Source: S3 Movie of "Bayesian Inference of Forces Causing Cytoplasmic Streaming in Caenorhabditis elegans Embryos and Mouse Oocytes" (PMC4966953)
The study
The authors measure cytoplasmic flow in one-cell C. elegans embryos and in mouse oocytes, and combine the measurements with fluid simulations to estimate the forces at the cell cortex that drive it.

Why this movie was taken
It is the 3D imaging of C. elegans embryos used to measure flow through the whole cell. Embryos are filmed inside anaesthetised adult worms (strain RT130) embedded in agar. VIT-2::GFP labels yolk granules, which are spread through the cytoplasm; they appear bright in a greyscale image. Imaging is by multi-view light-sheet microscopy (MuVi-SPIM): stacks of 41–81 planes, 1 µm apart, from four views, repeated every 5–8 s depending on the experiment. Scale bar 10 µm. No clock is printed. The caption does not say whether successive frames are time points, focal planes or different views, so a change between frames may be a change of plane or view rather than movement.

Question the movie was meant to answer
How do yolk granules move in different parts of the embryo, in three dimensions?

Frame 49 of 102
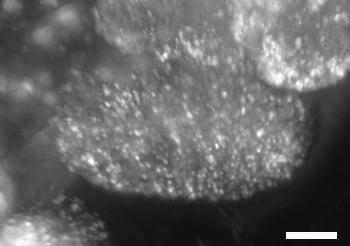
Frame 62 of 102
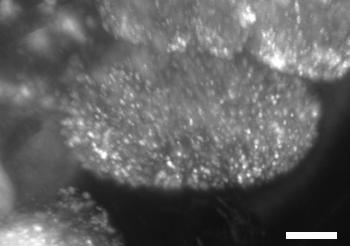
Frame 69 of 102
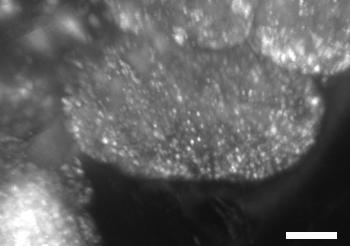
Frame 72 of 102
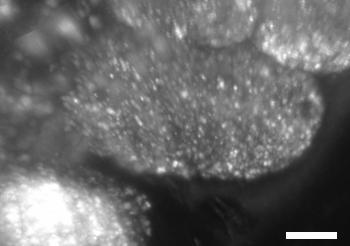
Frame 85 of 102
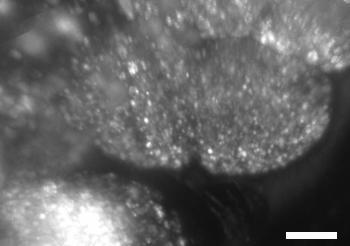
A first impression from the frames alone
The interior stream and the flank counterstream are out of step, suggesting off-axis or non-axisymmetric flow. Seen and measured in the notes: in frames 48-62 interior granules run toward the probable posterior pole at about 0.8-1.0 µm per frame while granules under the free flank barely move. Clear opposite flank movement is recorded in frames 63-83. In frames 98-102 the order reverses: flank granules move toward the furrow at about 0.55 µm per frame while the interior nearly stops. Known: fluid in a closed cell must balance in three dimensions, not within one view. Inference: at first the balancing cortical flow may run mainly along the hidden flank and reach the free flank later, for example if the sperm-derived cue is off-axis or the cortex also turns around the long axis. The simpler alternative is that thin cortical flow is under-sampled early and drift contaminates the last few steps.

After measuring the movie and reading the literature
Embryo's edge counterflow is mostly hidden, not absent
In one worm embryo the edge seems to stand still while the centre streams and later to move alone, but a thin early counterflow is present at the edge, and most of the late reversal is the whole embryo shifting and turning, except in the very last step.

The one-cell worm embryo streams like a fountain: the cortex slides anteriorly and cytoplasm returns through the middle. The first reader saw the two out of step: a still flank while the centre runs, then a moving flank while the centre stops.

What cannot be tested comes first. One view shows one flank, so flow on the hidden side and around the long axis is unmeasured. Everything here is one embryo.

Lab-frame speeds resemble the report: core +1.11 and flank −0.15 µm/frame in frames 48–62, core −0.15 and flank −0.91 in 98–102.

Early, the flank is not idle. Three drift estimates give −0.33 to −0.38 µm/frame, backward in 11, 11 and 12 of 14 steps. The layer is about 4 µm deep. A 5-µm band cancels a known synthetic counterflow to zero while a thin band recovers it. The same loss appears in S1 Movie in 4 of 4 comparisons. That is enough to explain why the flank looked still. Drift adds to it but is the smaller part.

A difference remains. Flank/core ratio is 0.25–0.36 in frames 55–62 and 0.75–0.84 in 63–72 by all three estimates, and the flank correlates slightly better when delayed six frames. Intervals mostly overlap, and S1 windows vary from 0.18 to 0.86, so I infer ordinary variation; I have not shown it. Running the other way, the flank may already creep anteriorly in 22–34, before a clear core stream.

Late, the four steps differ. At 98→99 the whole scene shifts and turns; flank motion falls from −0.87 to zero once that is removed. At 99→100 it falls from −0.74 to −0.28, and at 100→101 there is little. At 101→102 it stays: −1.01 becomes −0.86 with the core at +0.11. So a flank-only flow is seen clearly in 1 of 4 steps, at the end of the film, with no later frame to check it. Its cause is untested.

S1 Movie has flank backward in 38 and 34 of 42 steps and core forward in 41 of 42, without a still-flank phase.

The source paper uses this experiment to argue for axial symmetry; Fig 3C is a complete but uneven ring, with no time course. Lateral symmetry breaking and chiral flow are already published. I conclude that the claimed reversal is mostly sampling and whole-embryo motion (about 75%), and that off-axis flow is neither supported nor excluded.

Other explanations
1. Real uneven (off-axis) cortical flow that reaches the free flank later: about 12%. For: ratio rises from 0.25–0.36 to 0.75–0.84; weak flank-later correlation; local flank flow at 101→102. Against: counterflow already in 6 of 6 steps of 48–54, and possibly before the core stream in 22–34; Fig 3C shows a complete ring. The hidden flank is untested.

2. Change of section, tilt or roll, changing the apparent layer depth: about 8% as the main cause, likely contributory. For: scene jumps at 41, 45, 53–54, 83–84, 98 and fitted in-plane rotation of 0.6–1.6° in each of the last 4 steps. Against: does not explain 101→102 after rigid removal. Out-of-plane motion untested.

3. Chiral or circumferential cortical flow: about 3%. Known in this cell (PMC4269833). One view has no circumferential component: untested.

4. PIV noise alone: about 2%. Against: signs agree across three drift estimates and two correlation thresholds; synthetic shear recovered.

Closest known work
Nearest: PMC4966953 (source, opened): the same movie and bidirectional flow, shown as one field with axial symmetry. Differs: no time comparison. Left as new: only a time-resolved flank/core measurement in one embryo, and one unexplained final step.

PMC13630317 (opened, passages): lateral symmetry breaking starts cortical flow laterally and the axis then converges on the nearest pole; the known form of the off-axis idea. No yolk-granule timing.

PMC4269833 (opened, passages): chiral counter-rotating cortical flow, mean −2.9 µm/min; circumferential, not delayed axial flow.

PMC7848089 (opened, passages): review; cortical flow drives opposite cytoplasmic flow, and the sperm centrosome can drift.

PMC6803361 (not opened, abstract only): rotational cortical flow in compressed embryos during cytokinesis.

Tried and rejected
- My first draft called the late reversal mostly embryo shift without checking each step. The rigid fit narrows that: gone at 98→99, mostly gone at 99→100, little at 100→101, still present at 101→102.
- Frame-to-frame outline registration: tangential slip made it unreliable. First outline finder had a sign error.
- Square 5-µm PIV windows: blur the flank; replaced by thin flank-parallel bands.
- Zero-net-flux drift: assumes axisymmetry, so not independent evidence.
- Strip kymographs: too noisy to decide.
- Lag analysis: broad and weak; leans against my reading.
- Flank/core ratios in 22–47, 84–97 and 98–102: intervals too wide to use.

